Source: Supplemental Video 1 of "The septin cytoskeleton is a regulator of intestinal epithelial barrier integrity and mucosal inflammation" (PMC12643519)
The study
The authors study septin 9 (SEPT9), a GTP-binding protein that forms cytoskeletal filaments, in the intestinal epithelium. They use reporter and knockout mice, patient tissue and cultured human intestinal epithelial cell lines to test what SEPT9 does at cell-cell junctions.

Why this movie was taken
It is part of the cell-culture experiments, and follows a tight junction protein in living cells as a readout of how stable tight junctions are. The cells are HT-29 human colonic epithelial cells expressing GFP-tagged claudin-7 (green, labelled CLDN7), a tight junction protein. There are two panels side by side: left, control cells made with a control sgRNA ("HT-29 Ctrl sg RNA"); right, cells in which SEPT9 was knocked out by CRISPR/Cas9 ("HT-29 SEPT9 KO"). Only the green channel is shown. Each panel has a scale bar, but its length is not given in the text available. No clock is printed, and the frame interval and total duration are not given.

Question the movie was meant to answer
Where is claudin-7 in cells with and without SEPT9, and how does its distribution behave over time?

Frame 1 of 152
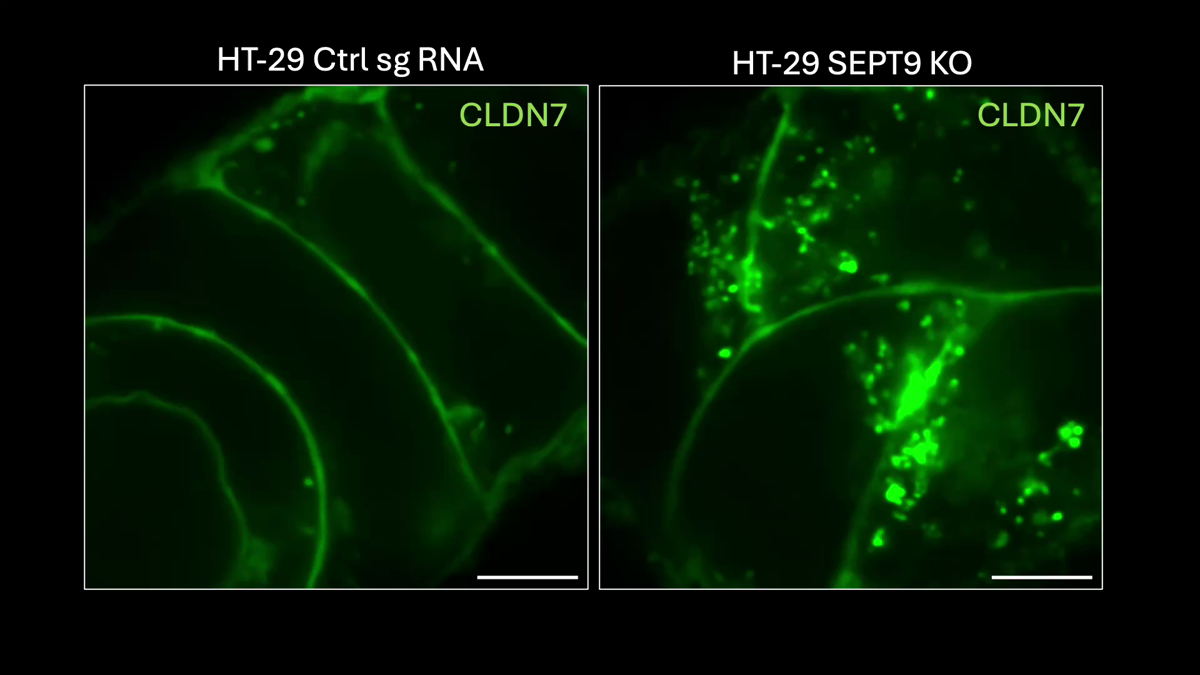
Claudin-7 is a four-pass membrane protein that meets claudins on the neighbouring cell and, in other epithelia, is anchored inside the cell to scaffolds such as ZO-1 and so to actin. The junctional pool is not fixed: claudins are delivered, endocytosed, and then recycled or degraded. Septins form filaments beneath membranes and associate with actin and microtubules, so SEPT9 could act by holding claudin-7 at contacts or by steering its traffic. The movie tests whether claudin-7 keeps its place without SEPT9.

In the control cells, nearly all the GFP-claudin-7 lies in thin, continuous lines along cell borders, with dark cytoplasm and only a few puncta, as expected if most of the protein is retained at the membrane. The SEPT9-knockout cells still line their contacts with claudin-7, so they can deliver at least some of it there, but they also hold a large punctate pool. Many puncta crowd beside borders, a few look hollow like vesicles, and a dense mass lies along one contact.

These are probably endosomes or lysosomes carrying internalised claudin-7, but one frame cannot exclude stalled delivery of new protein, or higher expression of the tagged protein in these cells. Movement of the puncta relative to the borders should help.

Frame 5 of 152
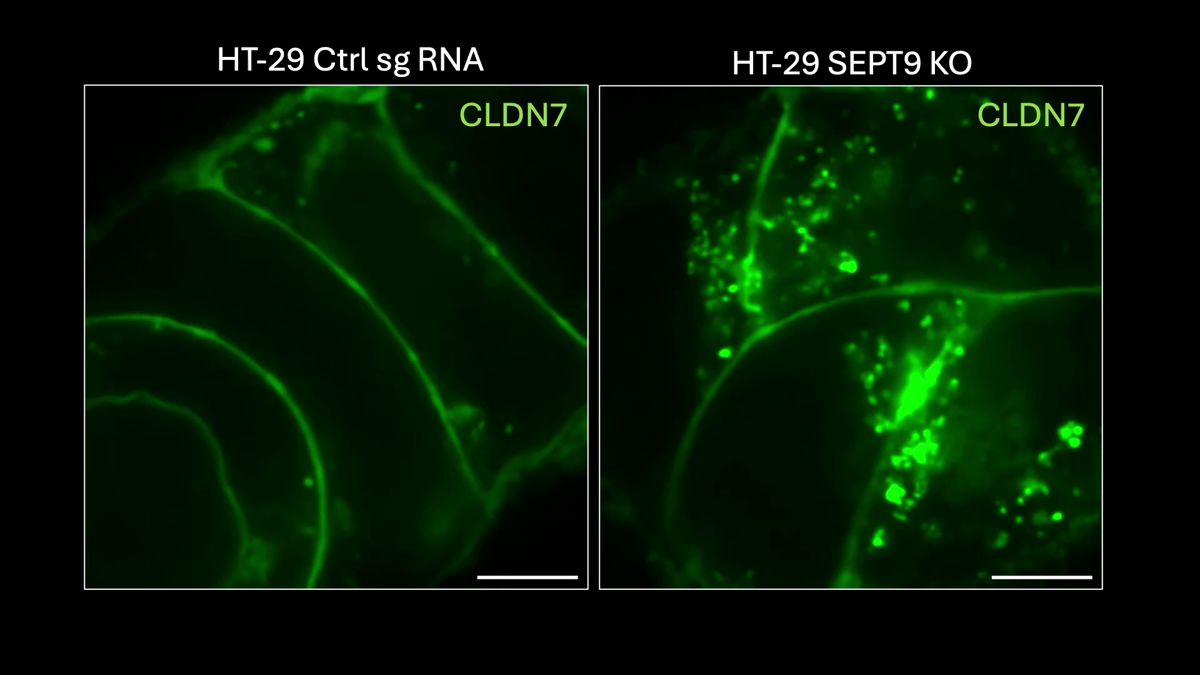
Claudin-7 has not visibly redistributed in either cell type over these few frames. The control cells keep their continuous junctional lines and the small membrane fold or bleb-like structure beside one contact, and the SEPT9-knockout cells keep the same puncta, hollow vesicles and dense mass in the same places.

The large internal pool in the knockout cells was therefore already established when recording began, and no claudin-7 is seen leaving or joining a border yet. This stillness does not show that the vesicles are immobile: endosomes typically move over seconds, but the frame interval is unknown and one acquired image may be held for several movie frames. Internalisation, stalled delivery and higher expression all remain open as explanations for the pool.

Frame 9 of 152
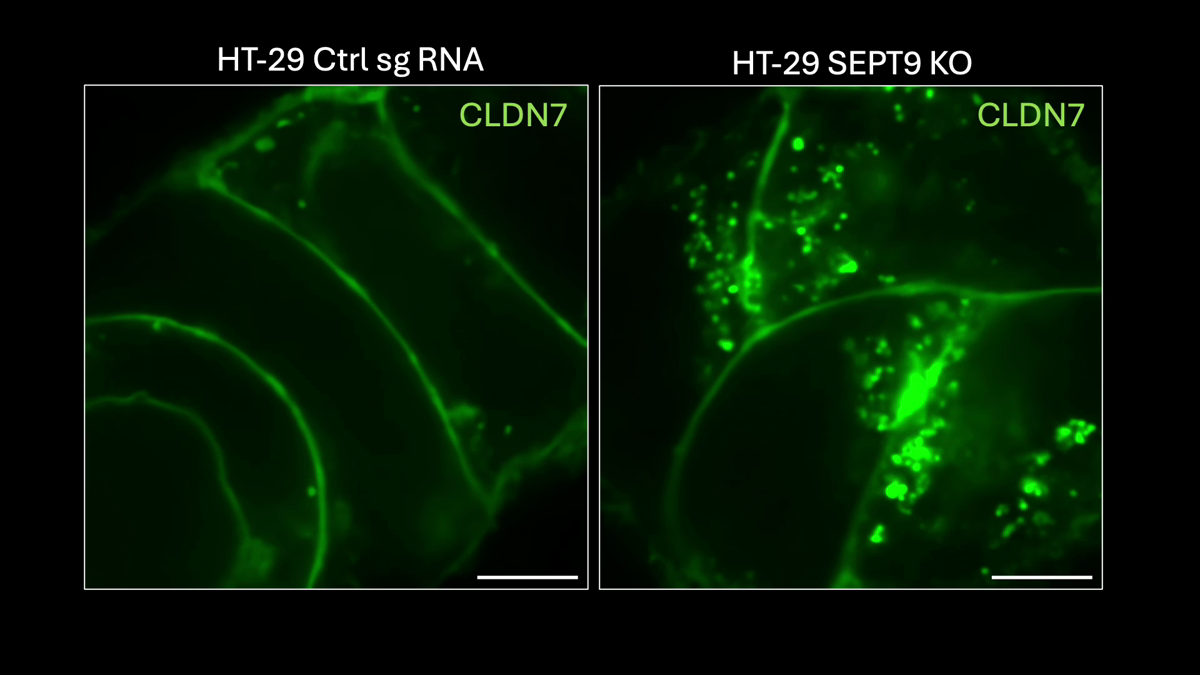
The SEPT9-knockout cells carry claudin-7 in mobile vesicles, while their junctional claudin-7 stays put. In a single step, puncta on both sides of the upper contact rearrange, a large round vesicle appears beside that contact, and the vesicle cluster in the lower cell regroups. The border lines and the dense mass along the contact barely change. The earlier stillness was one acquired image held over several frames, so it said nothing about mobility.

This argues against the small puncta being fixed aggregates and fits endosomes or other carriers, probably moved by motors on microtubules. The step is too coarse to track individual vesicles, and some may simply have entered or left the focal plane, so neither direction nor fusion can be read. The vesicles remain concentrated near the contacts, but uptake and stalled delivery both still fit.

The control cells' few puncta also shift slightly, while their junctions remain continuous.

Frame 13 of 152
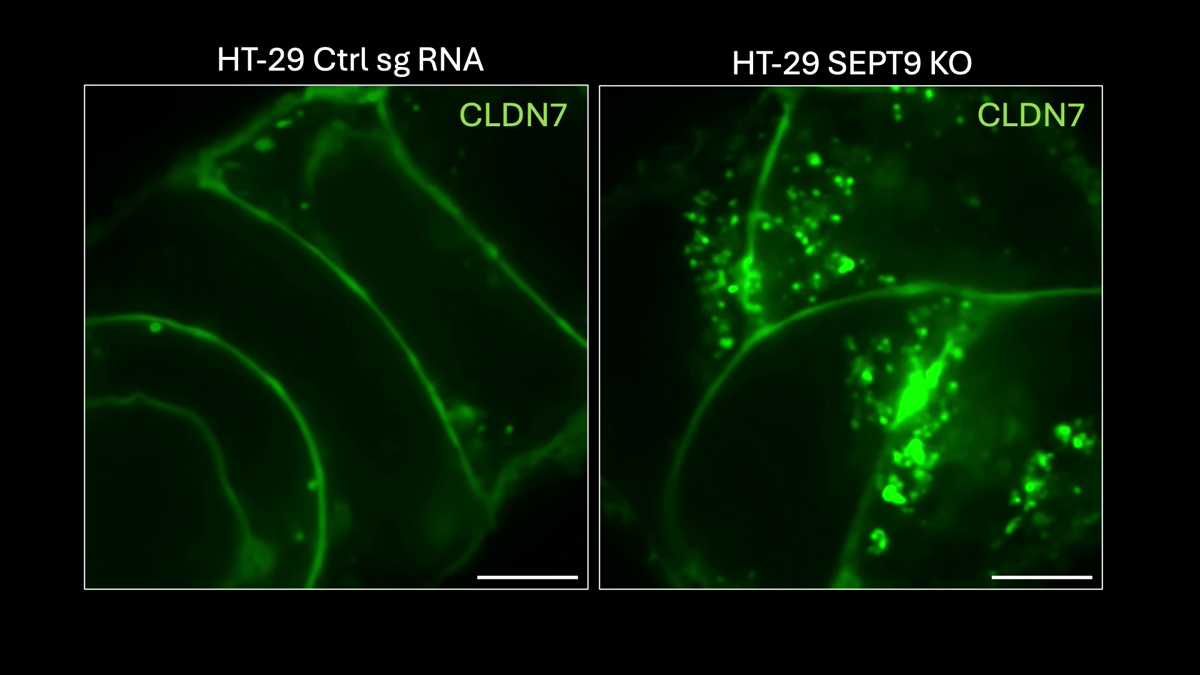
The SEPT9-knockout cells again reshuffle their claudin-7 vesicles in one acquired step, and mobility now seems to vary between compartments. Many small puncta beside the upper contact cannot be matched to earlier positions, whereas a bulky V-shaped body, a pair of puncta next to the curved border and the dense mass stay almost in place. Small carriers may be moving along microtubules while larger, perhaps late endosomal or lysosomal, bodies are tethered or slow.

Despite this movement, the pool neither disperses nor visibly drains into the junctions. In other cells, SEPT9 binds dynein and dynactin and takes part in carrying lysosomes toward the nucleus [PMC11430720], so its loss could also leave such organelles near the cell edge. That is a guess here, since no organelle marker is shown.

The control cells show a compact round body pressed against the inner side of the curved border, fuller and brighter than the small knob seen there before, so they also hold vesicular claudin-7; the difference is mainly in how much accumulates.

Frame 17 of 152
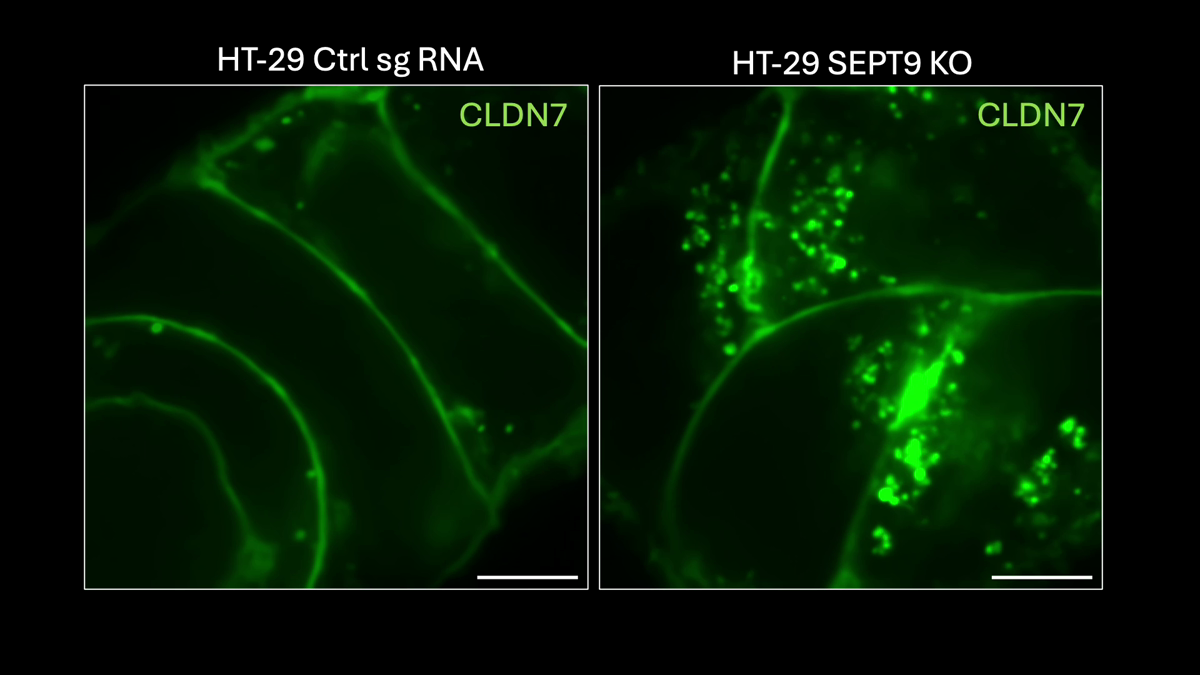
The SEPT9-knockout cells keep moving claudin-7 vesicles within confined neighbourhoods rather than sending them across the cell. In one acquired step, the puncta to one side of the upper contact draw closer together and the strung-out group in the lower cell becomes more compact, yet the V-shaped body and the pair beside the curved border barely move. Such local motion would fit short, back-and-forth motor runs, or vesicles caged by actin or tethered to one another, though the sampling is too coarse to separate these.

The dense mass stays on its contact but changes outline, and a rounded body beside its upper end becomes more distinct. It could be packed vesicles or a folded, tilted stretch of claudin-7-rich lateral membrane; budding or fusion cannot be claimed.

The control cells gain a few faint puncta inside one cell, perhaps simply entering focus, while their junctional claudin-7 remains continuous.

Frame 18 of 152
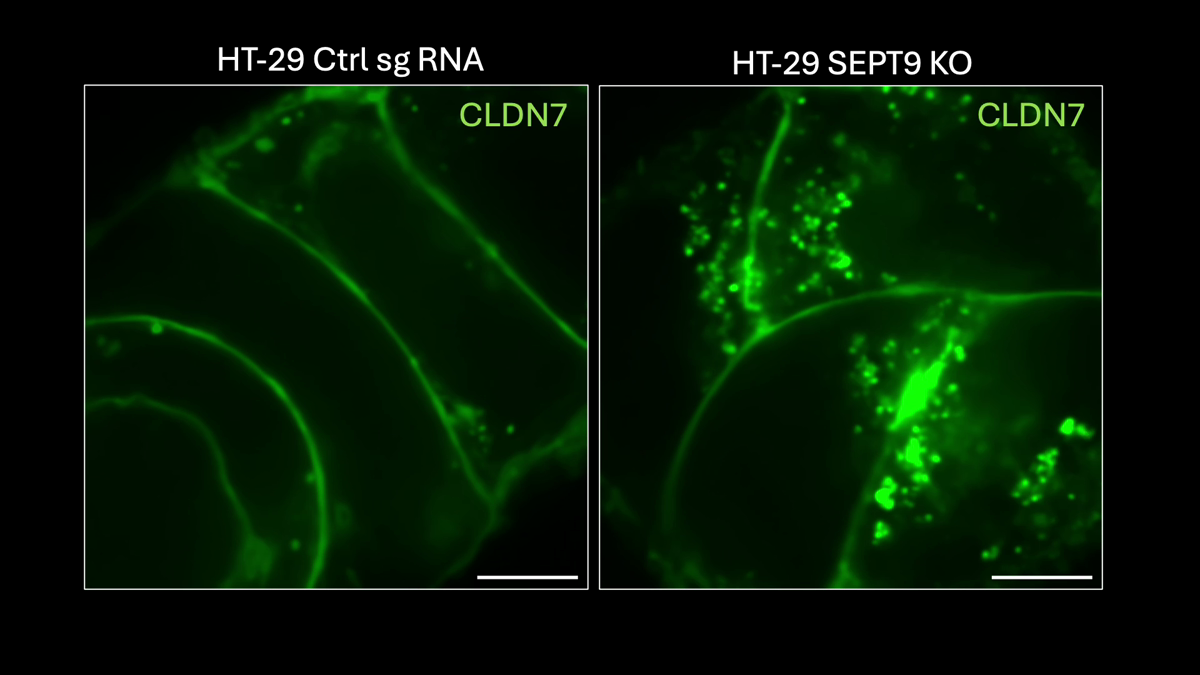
The SEPT9-knockout cells keep their larger claudin-7 bodies in place while smaller ones change arrangement around them. In the cell beside the dense mass, one bulky body holds its position while its two neighbouring puncta swing to a new side, and the lowest chain of vesicles folds into a tighter clump. Just below the mass, the round body at the end of the elongated cluster gives way to smaller puncta. That could be separation of clustered vesicles, true fission or a focal shift, and one step cannot tell. Small vesicles pivoting about a larger one would fit endosomes docked or tethered to a late endosome or lysosome, though this is a guess.

The dense mass keeps its shape and the rounded body stays by its upper end, so that body has neither clearly detached nor merged. The borders do not visibly gain or lose claudin-7.

In the control cells, only sparse puncta shift beside steady junctions.

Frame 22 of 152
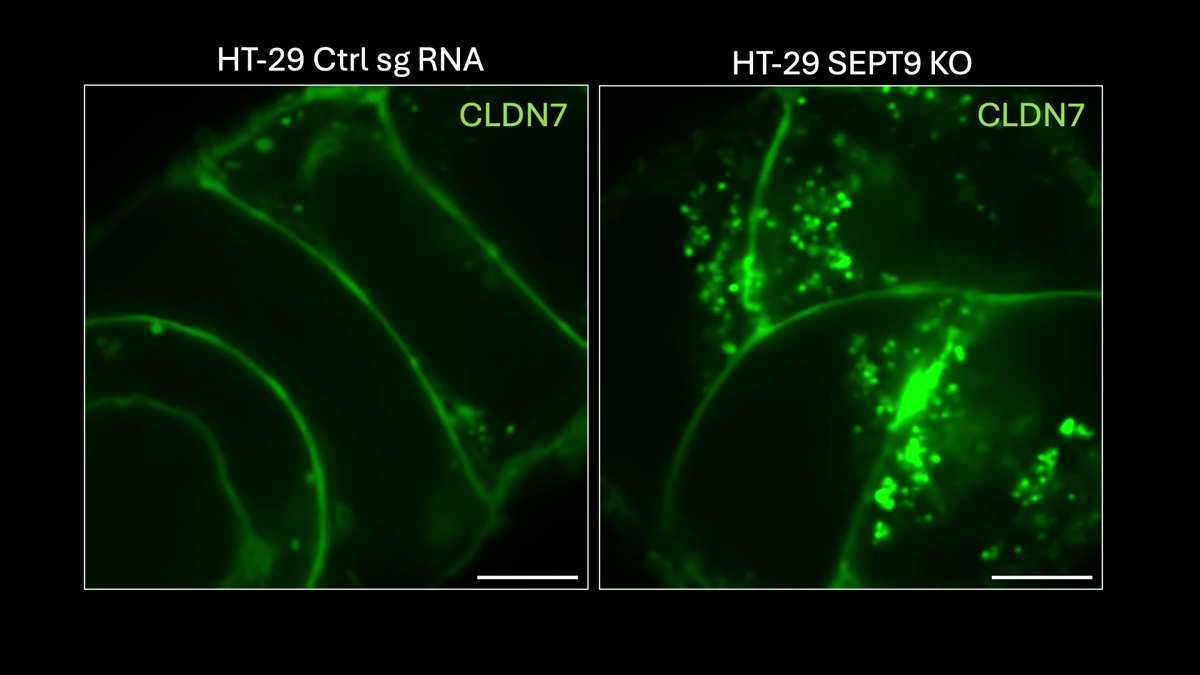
Neither the control nor the SEPT9-knockout cells visibly redistribute claudin-7 over this interval. Every knockout vesicle, the dense mass and the borders keep their positions, as do the control junctions and the few puncta beside the membrane tuft near one cell corner. Because even the small, previously mobile knockout vesicles stop together, this is most likely one acquired image held over several frames, as at the start, rather than a real pause in transport.

The interval therefore says nothing about whether the vesicle pivoting and cluster splitting seen in the last step continued or reversed. It also cannot show how long claudin-7 stays at the junctions, so impaired retention, stalled delivery and higher expression of the tagged protein all remain possible explanations for the knockout cells' internal pool.

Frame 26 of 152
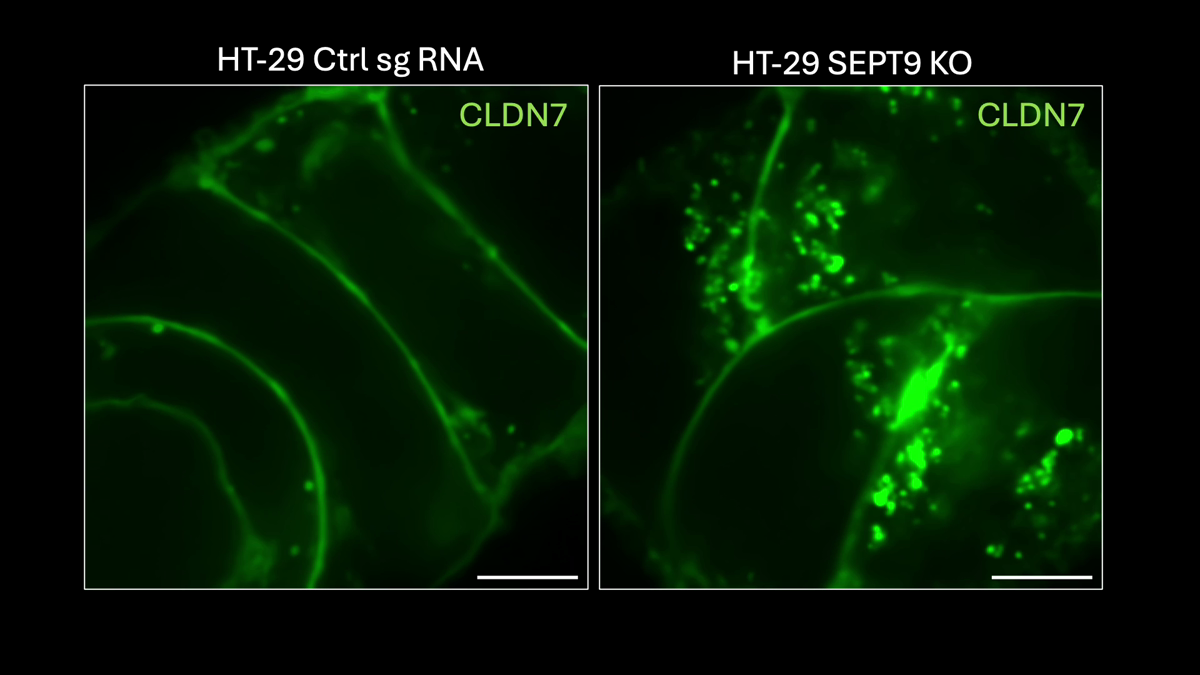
The SEPT9-knockout cells move even a large claudin-7 body this time, so size does not separate mobile from immobile compartments as cleanly as I suggested earlier. In the cell beside the dense mass, the bulky body that had held its place while smaller puncta swung around it shifts a short way toward the neighbouring vesicle chain and becomes a compact oval. It may be a late endosome or lysosome on a loose tether, or one making occasional short motor-driven runs; rotation or a small focal change could also alter its outline.

Where the upper contact meets the curved border, a bright round body now stands on the border, replacing a fainter thickening. It could be a vesicle arriving, one forming there, or one rising into focus. Across the dense mass, the loose group of vesicles spreads into a string, and vesicles beside the upper contact regroup without leaving their neighbourhood. The mass stays on its contact, with the rounded body still beside its upper end, and the borders are otherwise unbroken and unchanged.

In the control cells, one punctum shifts slightly along the inner side of a curved, unbroken border.

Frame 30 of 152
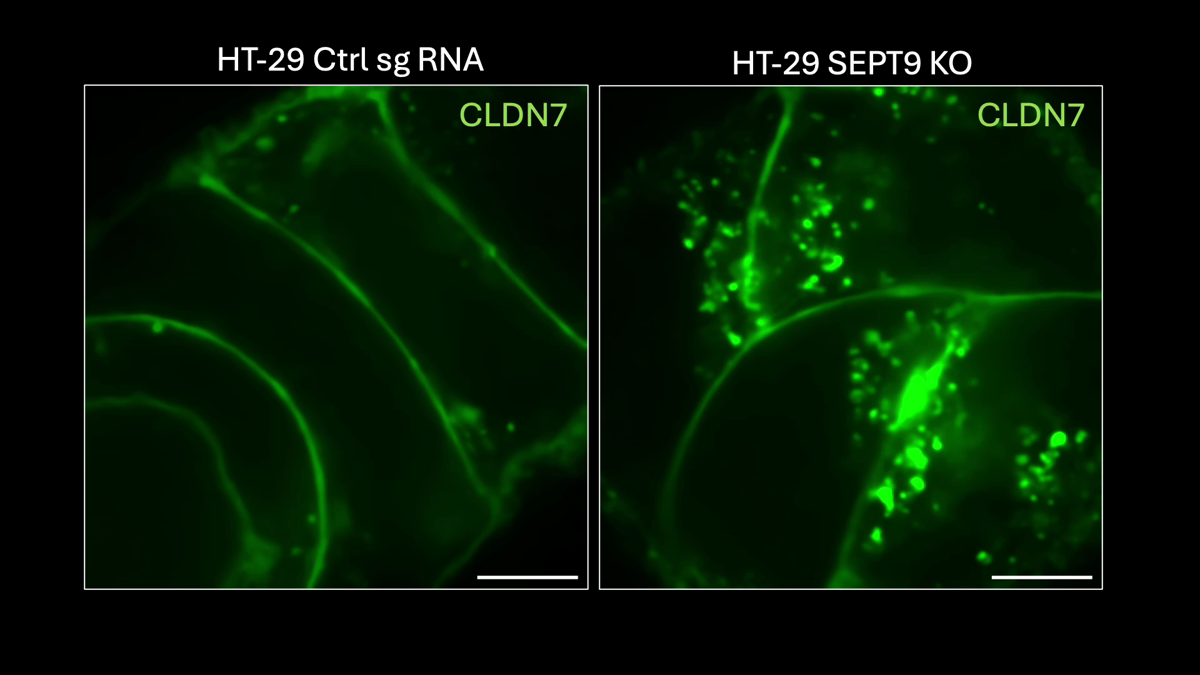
The SEPT9-knockout cells probably hold much of their internal claudin-7 on the limiting membranes of vesicles, as expected for a four-pass protein that cannot float free in the lumen. In one acquired step, the loose group alongside the dense mass resolves into a column of separate vesicles, several with a bright rim or crescent around a dimmer centre. The V-shaped body near the upper contact now reads as a hook, which could be a partly lined large endosome, a bent tubule or a few vesicles in contact. A small focal shift could also sharpen these outlines.

The elongated cluster below the mass opens into distinct bodies, and the chain beside the bulky body loosens, so earlier clumping was at least partly reversible crowding rather than fusion. The mass and borders persist, giving no sign of net exchange with the junctions.

In the control cells, sparse puncta shift or fade beside unbroken junctions.

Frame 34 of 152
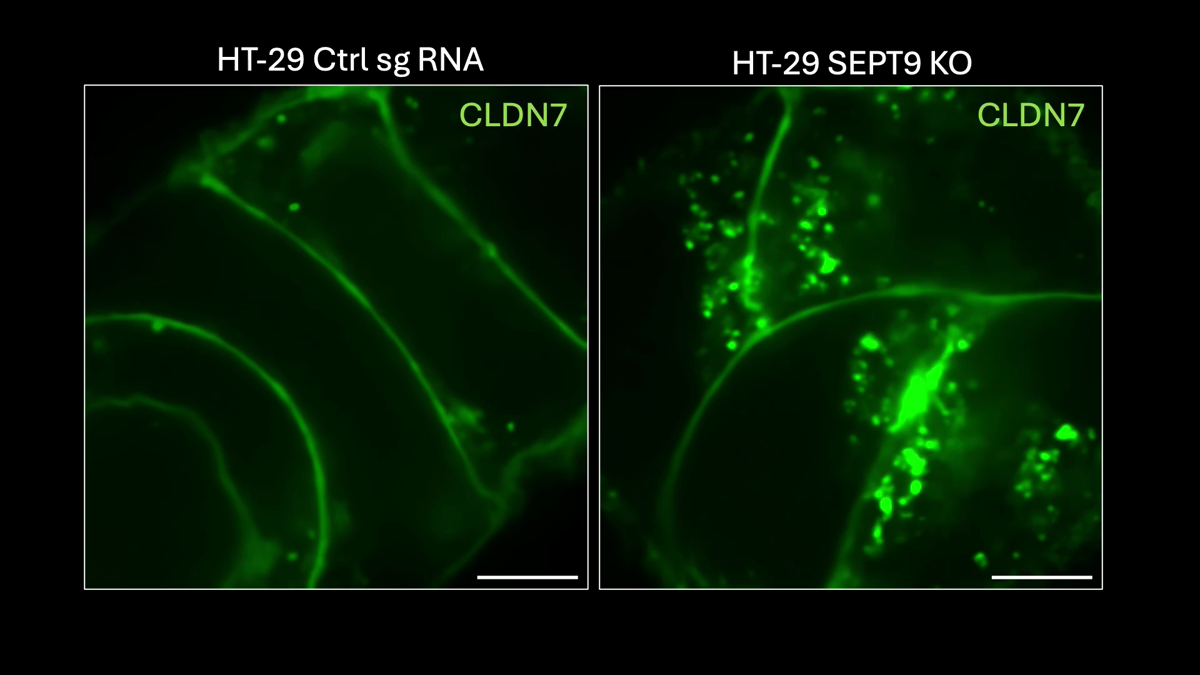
The SEPT9-knockout cells may carry some claudin-7 in tubules as well as round vesicles. In one acquired step, a crescent-shaped vesicle against the flank of the dense mass gives way to a short, straight process that runs from the flank into the cytoplasm. The crescent may have opened or been drawn out along a microtubule, as sorting and recycling endosomes form tubules in other cells; a fold of the lateral membrane, or a row of vesicles too close to resolve, would also fit. Whether the process joins the mass or merely lies against it is unclear.

The hook beside the upper contact closes into a compact wedge, which favours a flexible tubule or touching vesicles over a rigid, partly lined endosome. At the head of the vesicle column, dimmer bodies give way to one brighter body; clustering, fusion or a focal shift would each do this. The borders show no matching gain or loss.

The control cells lose or shift a few faint puncta, while their junctional claudin-7 stays continuous.

